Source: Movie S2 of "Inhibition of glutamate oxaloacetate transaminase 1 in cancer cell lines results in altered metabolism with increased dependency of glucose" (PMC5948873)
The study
The authors knock out (CRISPR/Cas9) or knock down the enzyme GOT1, which interconverts aspartate and oxaloacetate, in human cancer cell lines (143B osteosarcoma, A549 lung), and test growth, metabolism and responses to changes in nutrients.

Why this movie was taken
It records cell shape after a change of medium. Cells were grown for some days without changing the medium (4 days in the methods), so that nutrients ran down; the old medium was then replaced with fresh DMEM containing 4.5 g/L glucose. A companion movie uses glucose-free DMEM. The cells are most likely GOT1-null 143B cells, but the caption does not name the line or genotype. Single panel, transmitted light, no fluorescent marker; the colour reports nothing specific. There is no printed clock or scale bar, and the frame interval and total duration are not given. It is not stated how long after the medium change the first frame was taken.

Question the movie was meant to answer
Does the morphology or arrangement of the cells change after nutrient-depleted medium is replaced with fresh glucose-containing medium, and if so how and when?

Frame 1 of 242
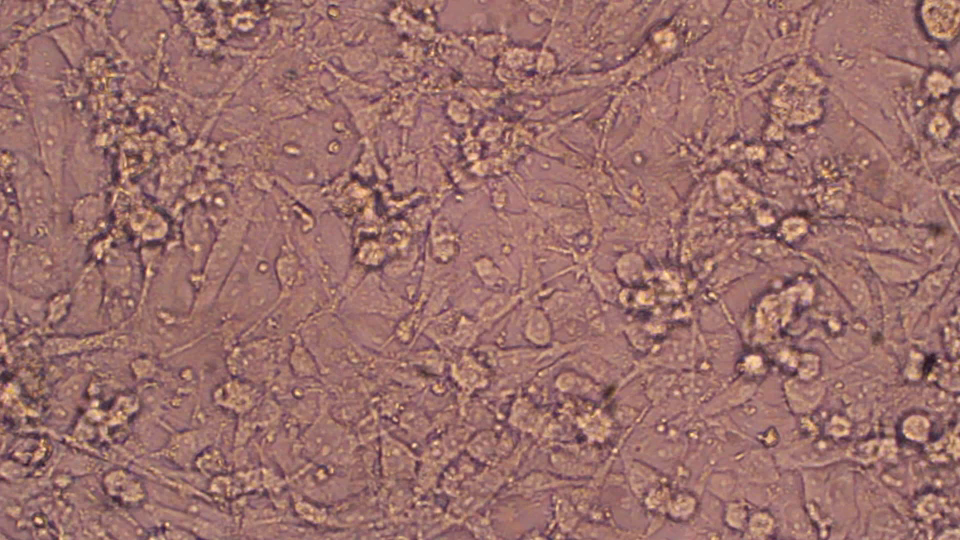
These are adherent human cancer cells, probably GOT1-null 143B osteosarcoma, held flat by adhesions and an actin cytoskeleton whose upkeep costs ATP. GOT1 interconverts aspartate and oxaloacetate in the cytosol. In proliferating cells generally, it helps supply aspartate for nucleotide and protein synthesis, and through the malate-aspartate shuttle it helps regenerate the NAD⁺ that glycolysis needs. Cells lacking it should have less flexibility when nutrients run out. After days in unchanged medium, probably low in glucose and high in lactate, they have been given abundant glucose, so the movie asks whether restored fuel changes their shape or arrangement.

At this first frame the population is mixed. Most of the surface is still covered by attached, thinly spread cells, polygonal or spindle-shaped, some with discernible nuclei and many drawn out into long, narrow processes, so much of the layer retains adhesion and polarity. On and among them sit rounded, refractile cells and granular clumps, which probably include dying cells and their fragments from the starvation period. A few smooth round cells could instead be mitotic or just loosely attached; without a viability marker, shape cannot decide. Because the delay since refeeding is unknown, this is a starting reference, not a strictly pre-glucose state.

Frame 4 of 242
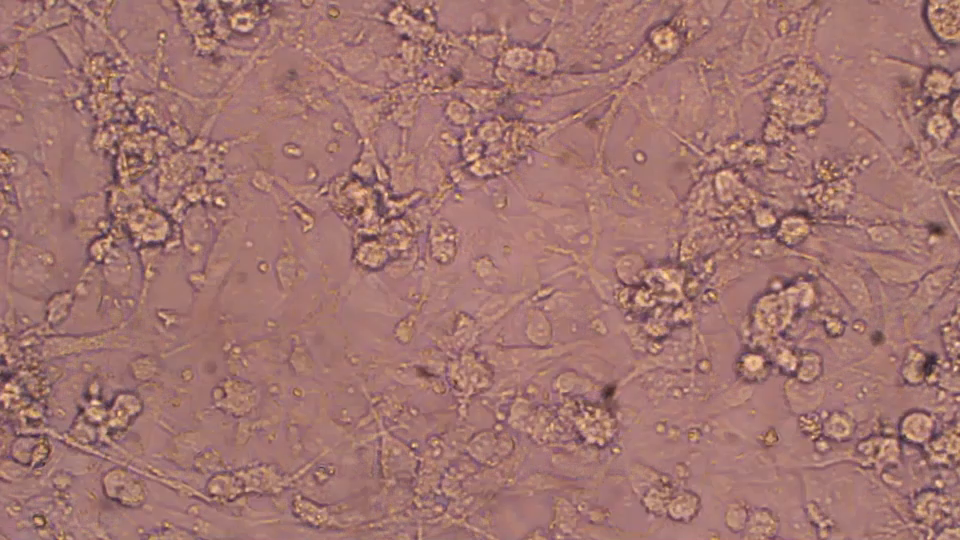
The population shows no convincing response to glucose yet. The clumps, the rounded cells and the long processes that can still be traced all keep their places, and no cell can be seen detaching, dividing or spreading. The thin, spread cells between the clumps do become much harder to see, but this happens abruptly across most of the layer while the taller rounded cells stay distinct. That pattern fits a change of focus or lost image detail better than cells retracting or dying, so the open-looking areas should not be read as bare substrate.

Real retraction would probably leave shortened processes and newly rounded bodies where the flat cells had been, and these are not evident. Glucose uptake and glycolysis may already have risen, since they can respond well before shape does, but unlabelled images cannot show it. Any remodelling of adhesions and actin has yet to show.

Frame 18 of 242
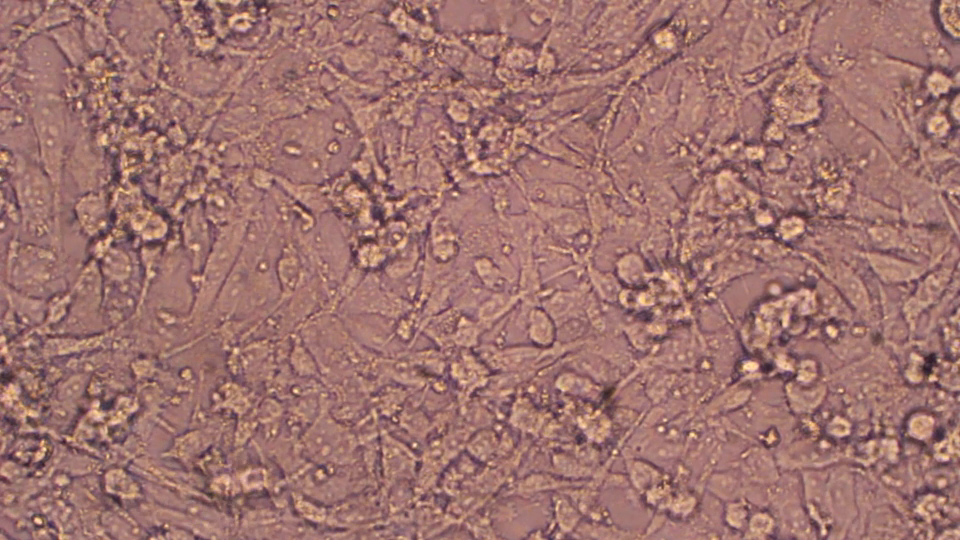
The attached layer has survived and keeps its arrangement, with no population-wide response to glucose yet. Spindle-shaped and polygonal cells, with their borders and long processes, are again visible between the clumps. They reappear all at once and then hold their shapes, far too abruptly and uniformly for cells to have respread. This supports the earlier view that the apparent loss of flat cells was optical, and it shows that the adhesions and cytoskeleton of many cells came through starvation well enough to keep them spread.

Most rounded cells and granular clumps also stay put, with no clear sign of reattachment or division. Late in the interval a loose group of round cells or cell remnants drifts in over the lower part of the layer. It is blurred because it lies above the attached cells, and they remain in place beneath it, so this is floating material in moving or settling fluid, not local rounding or lifting of the layer. Renewed ATP production or biosynthesis could be under way, but nothing visible here reports it.

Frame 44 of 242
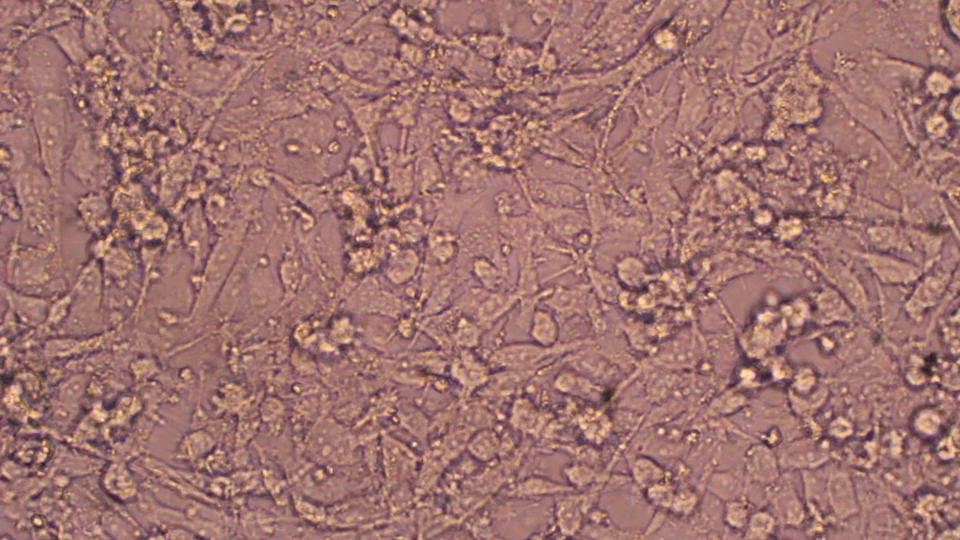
The attached layer still keeps its overall arrangement, but the loose cluster of round cells or cell remnants comes to rest on it. The cluster travels as a unit over the elongated cells, quickly at first and then ever more slowly, stopping by about frame 40, and it sharpens as it stops, so it was probably carried by fluid while sinking. No spreading or protrusion suggests that it crawled. Its stopping shows contact or trapping, not yet integrin-based reattachment or recovery.

Smaller changes appear within the population: the open, irregular clump on the opposite side of the layer becomes more compact, and a few cells in and beside the central clump change outline. Actomyosin contraction or local movement of living cells could cause this, as could passive resettling of debris. Most spindle-shaped cells keep their long processes, and the cell-free share of the surface hardly changes, so there is still no coordinated shape response that could be credited to glucose.

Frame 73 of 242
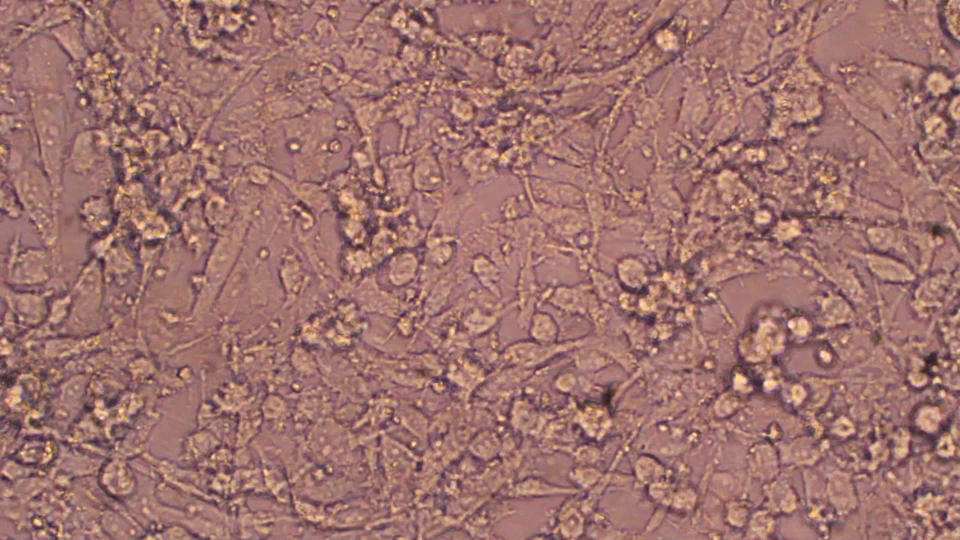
Attached cells are now probably remodelling locally, because the changes are gradual and differ from cell to cell. In the central layer, a few cells take on more compact, oval outlines, and a branched cell beside the upper strands loses its star-like shape. A flat cell bordering the open gap on the opposite side draws in its margins and becomes compact and fringed, and that gap enlarges. Cell-free surface begins a small but steady rise while the rest of the layer stays equally sharp, so retraction, perhaps by actomyosin contraction, explains it better than focus. Most spindle cells keep their long processes, so adhesion and polarity persist.

In the irregular clump beside the gap, the main mass becomes rounder while its round neighbours separate and shift. This is mainly stepwise rearrangement, without visible spreading onto the free surface, so contraction, loosening contacts and passive resettling all remain possible. The cluster that came to rest on the layer in the last interval loses its bright, raised look early and then stays granular in the same place. It has settled, flattened or begun to disintegrate, but it sends out no visible lamella, so reattachment is not shown. Glucose may be fuelling actin turnover, but neither coordinated recovery nor widespread death is evident.

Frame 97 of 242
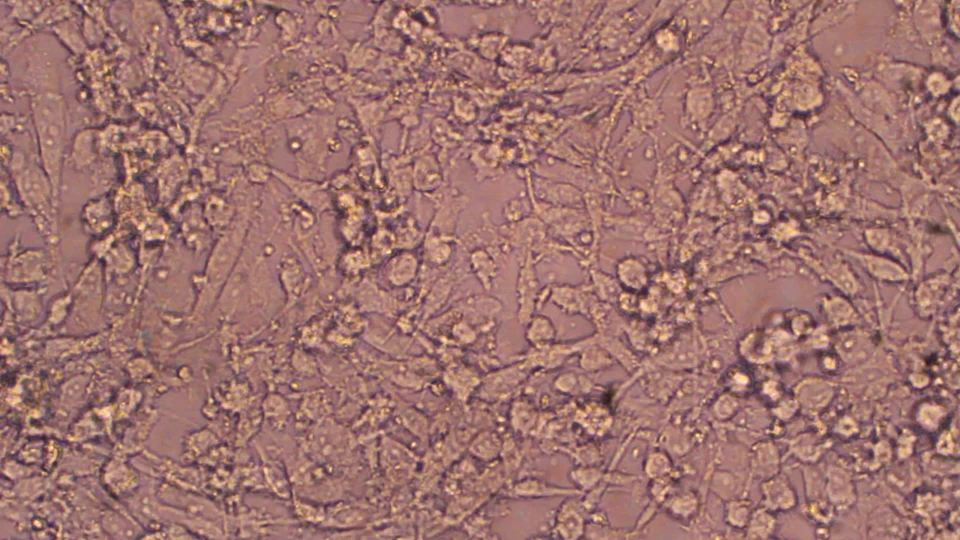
Cells in the irregular clump beside the open gap are rearranging rather than steadily contracting, while the attached layer around them goes on giving up ground. The clump's rounded main mass opens into a looser, curved chain along the gap, and several neighbouring round cells shift and lose some of their bright, refractile look. Most of this happens early, with smaller adjustments afterward, which favours weak, changing contacts; settling, partial flattening or loss of cell integrity could each explain the dimming. No cell visibly spreads into the gap, and the free surface there is still enlarging, so refeeding has not produced colonisation.

In the central layer, one oval cell ends smaller and more ragged, consistent with local retraction or injury, and the free space around it about doubles. On the left, the upper part of the large clump begins to come apart from the rest. Most spindle cells retain their processes, so adhesion persists amid uneven remodelling. Glucose could be supplying ATP for actin turnover, but this movie alone cannot show that it caused these changes.

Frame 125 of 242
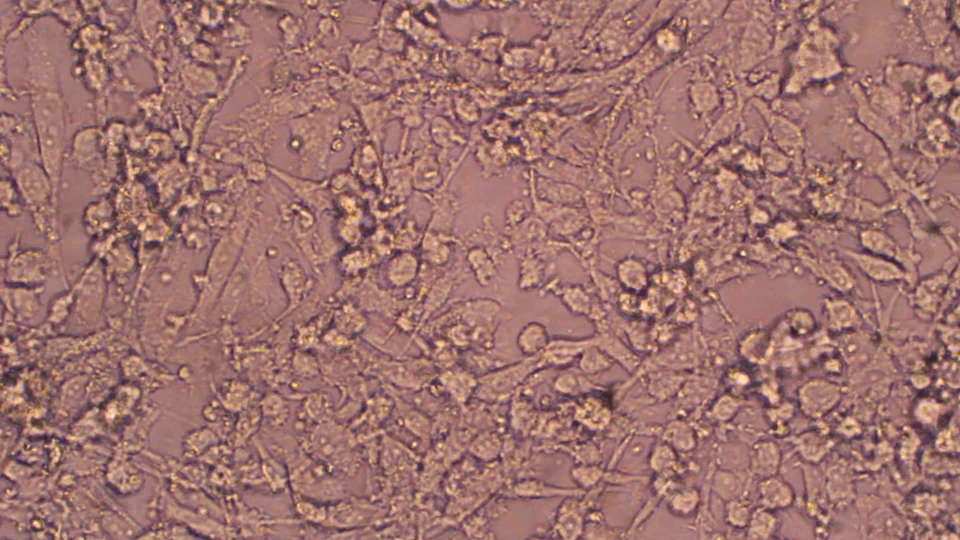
Attached cells are now pulling in enough to open the layer, and groups that were joined come apart. In the central layer, the spaces widen as bordering cells narrow. One elongated cell draws in and gives way to a smaller, ragged body, and the oval cell below it is left rounder beside a clear gap. The upper part of the large left-hand clump separates from the rest, leaving a thinly littered space between them, and surface begins to clear between that clump and the central one.

On the far side of the layer, the raised mass above the strands moves as a unit toward its upper connection, by about two-fifths of its own length, while its lower lobe is drawn out to a corner and trails behind. That slow, directed shift suggests towing by tension in the cells it is joined to as its lower hold gives way; it does not show whether the mass itself is alive or contractile.

The curved chain beside the open gap mostly holds its form, so its earlier rearrangement has slowed. Nearby spindle cells look thicker and better defined but remain attached. Refeeding has therefore not brought visible net spreading. Glucose-derived ATP could power this contraction, but lasting starvation injury could also weaken adhesions, and shape cannot separate the two.

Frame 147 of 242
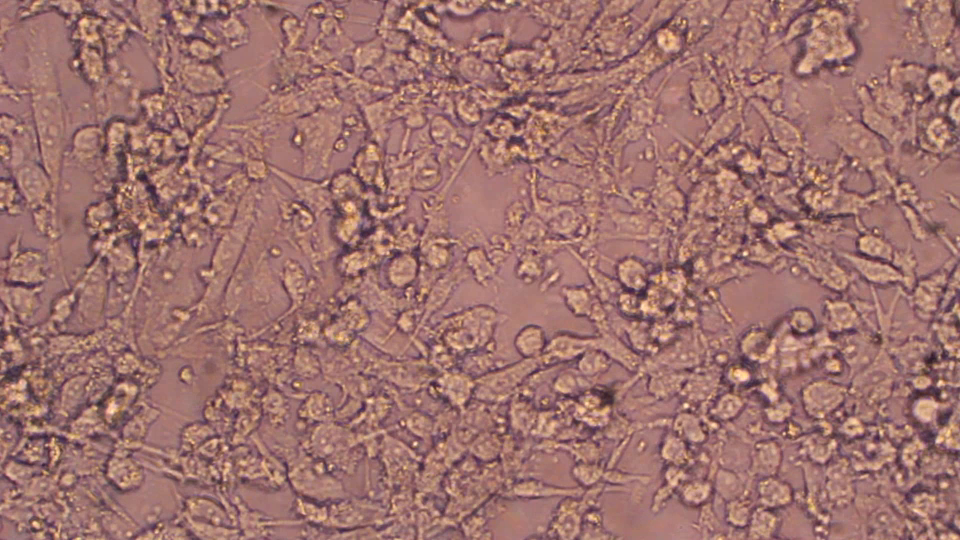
Retraction is now spreading to cells that had kept their elongated shape, so the loss of spread area is becoming more general, and cell-free surface grows about twice as fast as in the previous interval. Beside the right-hand strands, the cells of a long diagonal strand narrow and their borders draw in, leaving wider spaces and a knobbly remnant. The upper cell of the neighbouring spindle pair shortens into a thicker oval, while the lower one stays pointed. The long process rising from the large left-hand clump shortens toward its base, and a slender process below the curved chain is likewise drawn back into its own group of rounded cells. These progressive, cell-by-cell changes fit adhesions giving way under actomyosin tension.

The raised mass above the strands parts from the neighbour at its outer corner, which blunts, and keeps moving the same way with little other change of form, so it is probably still being towed. Below the left-hand gap, granular cells gather into a denser clump.

Many anchored cells remain, and no clear spreading into free space or division is seen. Glucose has thus not visibly restored spreading; whether it fuels this contraction or starvation injury persists despite it cannot be told here.

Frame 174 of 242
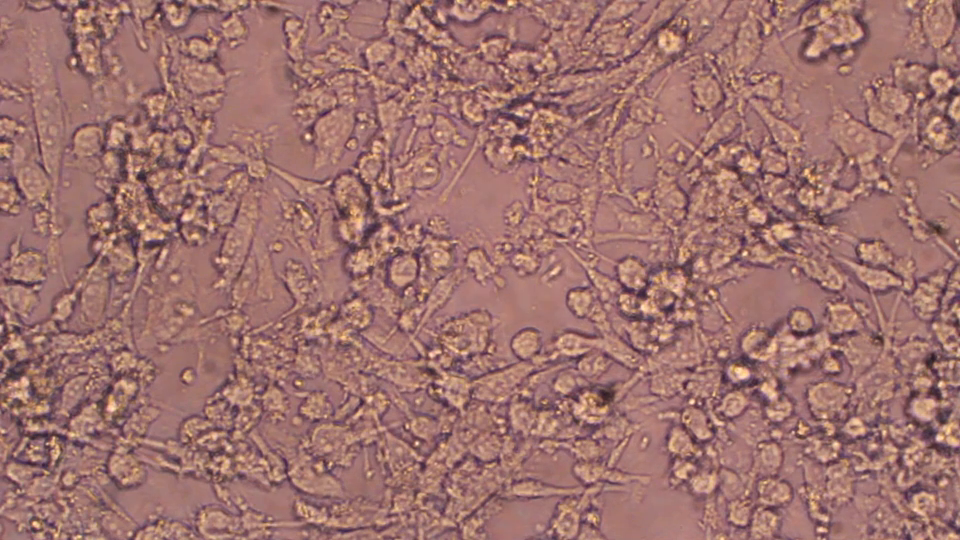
The attached layer keeps breaking into tension-bearing strands and clumps, and retraction now reaches the cells between the large left-hand clump and the central clump. There, a granular, elongated cell or strand steadily withdraws its free end away from the left-hand clump, while the long process rising from that clump shortens further, so the gap between them widens from both sides. The broad, flat cell just below narrows to a smoother, spindle-like outline. The small branched cell beneath it still holds a straight process to the central clump, suggesting a surviving anchor under load.

Gradual withdrawal toward remaining contacts fits actomyosin pulling against failing adhesions; passive recoil of damaged cells is also possible. Near the middle, an angular cell rounds up, but no division follows to show that this was mitosis.

Many spindle cells remain anchored, and none visibly spreads into the new spaces. Glucose-fuelled contraction and persistent starvation injury both remain plausible.

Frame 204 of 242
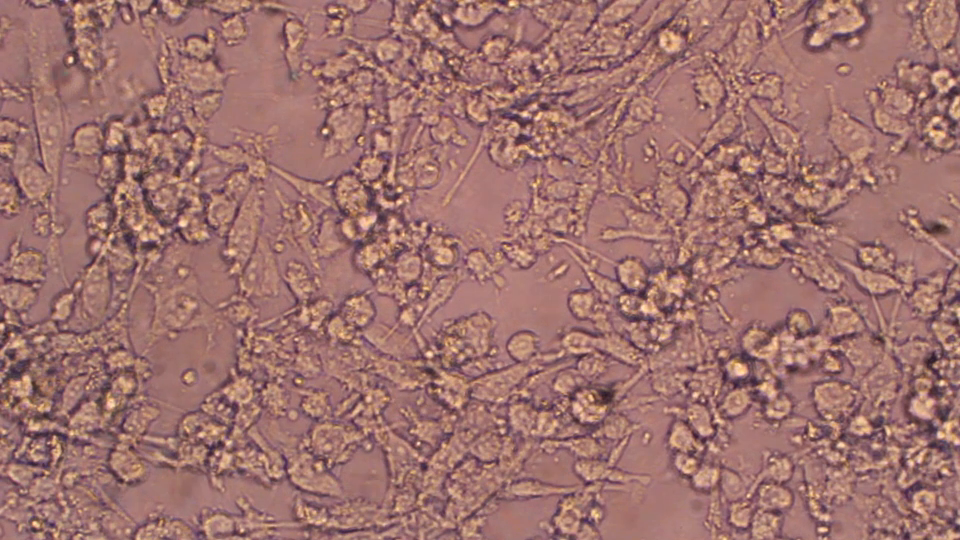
Cells are withdrawing from the edges of existing gaps, and the attached layer is giving way to tighter clusters linked by a few tethers. Beside the upper-left gap, bordering cells pull back gradually toward the central clump, clearing granular material and exposing more surface. That clump's dark, elongated mass resolves into separate rounded bodies and loses its short side projection, while the granular group below it also gathers into rounder cells. Rounding with shrinking contact fits actomyosin tension exceeding adhesion, although blebbing or dying cells could look similar.

The flat cell below the large left-hand clump becomes more angular as space opens beneath it. Far to the right, the chain joining the angular cell to its neighbours parts, suggesting that a loaded contact failed.

The star-shaped cell keeps its long tether and bears fine fingers facing the gap, but these could be retraction fibres as easily as new protrusions. Glucose has still produced no clear respreading; its role in the contraction remains unresolved.

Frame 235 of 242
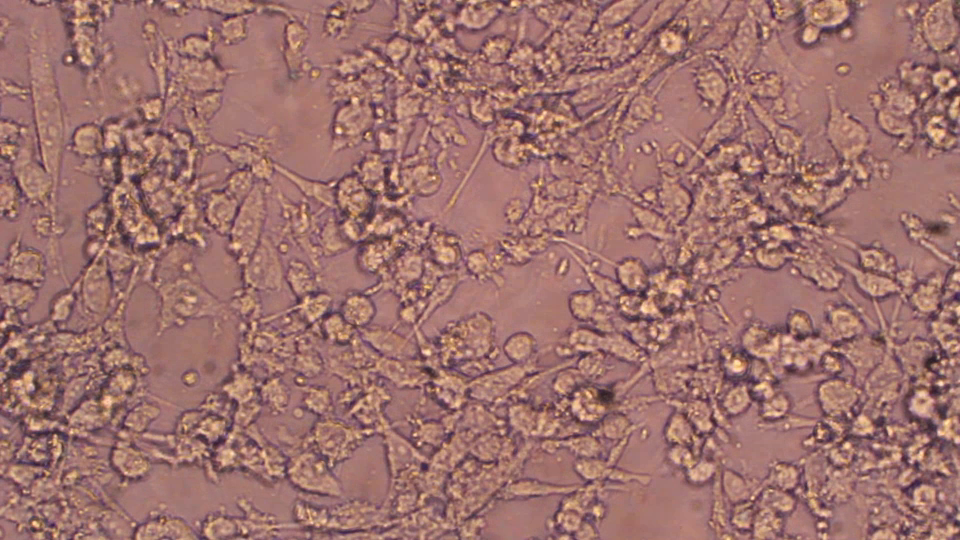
Remaining spread cells are still losing area, but they do so by curving inward between surviving anchors rather than letting go completely. The flat cell below the large left-hand clump gradually becomes a small star, its edges drawn concave between a few pointed attachments as the space around it opens. Such arcs suggest actomyosin tension between discrete adhesions. At the upper-left gap, the leaf-shaped cell on the central-clump side becomes more compact, and a granular cell below that clump ends smoothly rounded and more isolated. Far to the right, the angular cell narrows behind a tapered tail.

The star-shaped cell's fingers persist without advancing, so retraction fibres now seem likelier than exploratory protrusions. The raised mass above the right-hand strands ends rounder, with a lobe and a small sphere that it already carried; part of it lies outside the field, so this outline is not good evidence of blebbing or death.

Many tethers and spindle cells hold. Late in the movie, glucose has brought no visible net respreading; continued contraction neither proves recovery nor rules out injury.

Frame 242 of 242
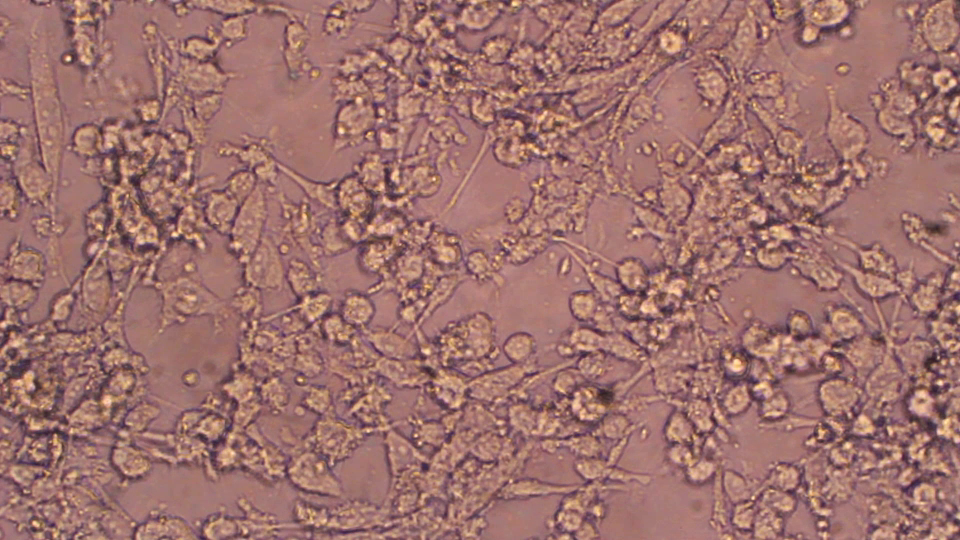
Cells are still losing their hold when the movie ends, so tension and adhesion have not settled into balance. The long-tethered, star-shaped cell beside the upper-left gap is losing its link toward the large left-hand clump: the connection thins and parts, and the freed arm draws back into a beaded stub while its tether to the central clump holds. A quick release on one side only suggests a loaded contact failing, though damage to the process could do the same. The small concave star below the left-hand clump, most spindle cells and the rounded clusters change little in these few frames, and no cell divides or respreads.

Across the movie, refeeding is followed by slow, uneven loss of spread area, beginning locally before frame 73 and fastest from about the middle, while many cells stay anchored. The glucose-free companion shows similar retraction, so glucose is not needed for it. An inability of GOT1-null cells to rebalance NAD⁺ and aspartate on sudden glucose return therefore cannot be the whole explanation. Delayed starvation damage, or causes common to both dishes such as fresh medium, pH or stage conditions, are simpler candidates. GOT1-competent cells, an undisturbed dish, and viability or ATP measurements are still needed.

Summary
Adherent cancer cells, probably GOT1-null 143B, stay spread by balancing adhesion to the substrate against actomyosin tension, both of which need ATP. GOT1 normally helps supply cytosolic aspartate and, through the malate-aspartate shuttle, supports NAD⁺ regeneration. Cells lacking it should be less flexible when nutrients change. Time is given in frames because no interval is stated.

At frame 1, a nearly continuous layer of thin cells lies among rounded cells and granular clumps, probably including starvation casualties. The layer keeps its arrangement through about frame 44, while a loose cluster drifts in (frame 15) and settles on it (by frame 40), probably passively. Local retraction follows by frame 73. By frame 125, bordering cells have narrowed, gaps have opened and the large left-hand clump has split. Opening is fastest at frames 125-174, as elongated cells withdraw too. By frame 204, compact clusters are joined by fewer tethers. Opening then slows slightly but does not stop, and one tethered cell loses a link at about frames 236-238. Many cells stay anchored. Net spread area falls, probably because tension outpaces adhesion, and neither net respreading nor a clear division is seen.

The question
Yes, morphology and arrangement change. Clearly cell-free surface stays near 1.5% of the field through frame 44, then reaches about 2% at frame 73, 4% at 121, 7% at 169 and 11% at 242. The exact values depend on how bare surface is defined, but the course does not. Rounded clusters, thicker outlines and isolated tethers replace the thin cells.

Glucose is not needed for this change. The glucose-free companion, one field, holds near 4% until about frame 100 and then opens to about 10% by its end, with the same compaction and tethers. Its different starting density and the lack of a time scale prevent any ranking of onset or speed, so a modest glucose effect is not excluded. Shared causes, including the preceding starvation, fresh medium, pH and stage conditions, are favoured. An undisturbed dish and GOT1-competent cells would separate these, and viability markers would distinguish injury from active reorganisation.

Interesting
Retraction is delayed and patchy. Neighbouring cells round up while others stay spindle-shaped (frames 125-242), perhaps reflecting unequal ATP, redox state or adhesion. I am confident of the patchiness, not the cause. Single-cell ATP and NADH/NAD⁺ sensors with a viability dye, in GOT1-null and rescued cells, would test it.

Some cells retract with discrete anchors intact, and some anchors then fail. The broad cell below the large left-hand clump becomes a concave star by frame 235, while the tethered cell above it loses one link near the end and recoils. In HeLa cells, partial loss of adhesion itself triggers actomyosin-driven rounding that promotes further detachment (PMC10165398), and a similar loop could make retraction accelerate here. Confidence in contractility is moderate. Paxillin and actin imaging, traction-force microscopy and blebbistatin could separate active pulling from passive collapse.

Cells also pull on one another. A raised mass above the right-hand strands lies still until about frame 75, then is carried steadily toward its remaining connection, slowing as it reaches the edge of the field by about frame 184. Towing by shrinking neighbours is likely; whether the mass was alive is unknown. Cell-cell adhesion may thus outlast substrate adhesion, with low confidence. Cadherin and integrin blocking, caspase reporters and later regrowth would test this.

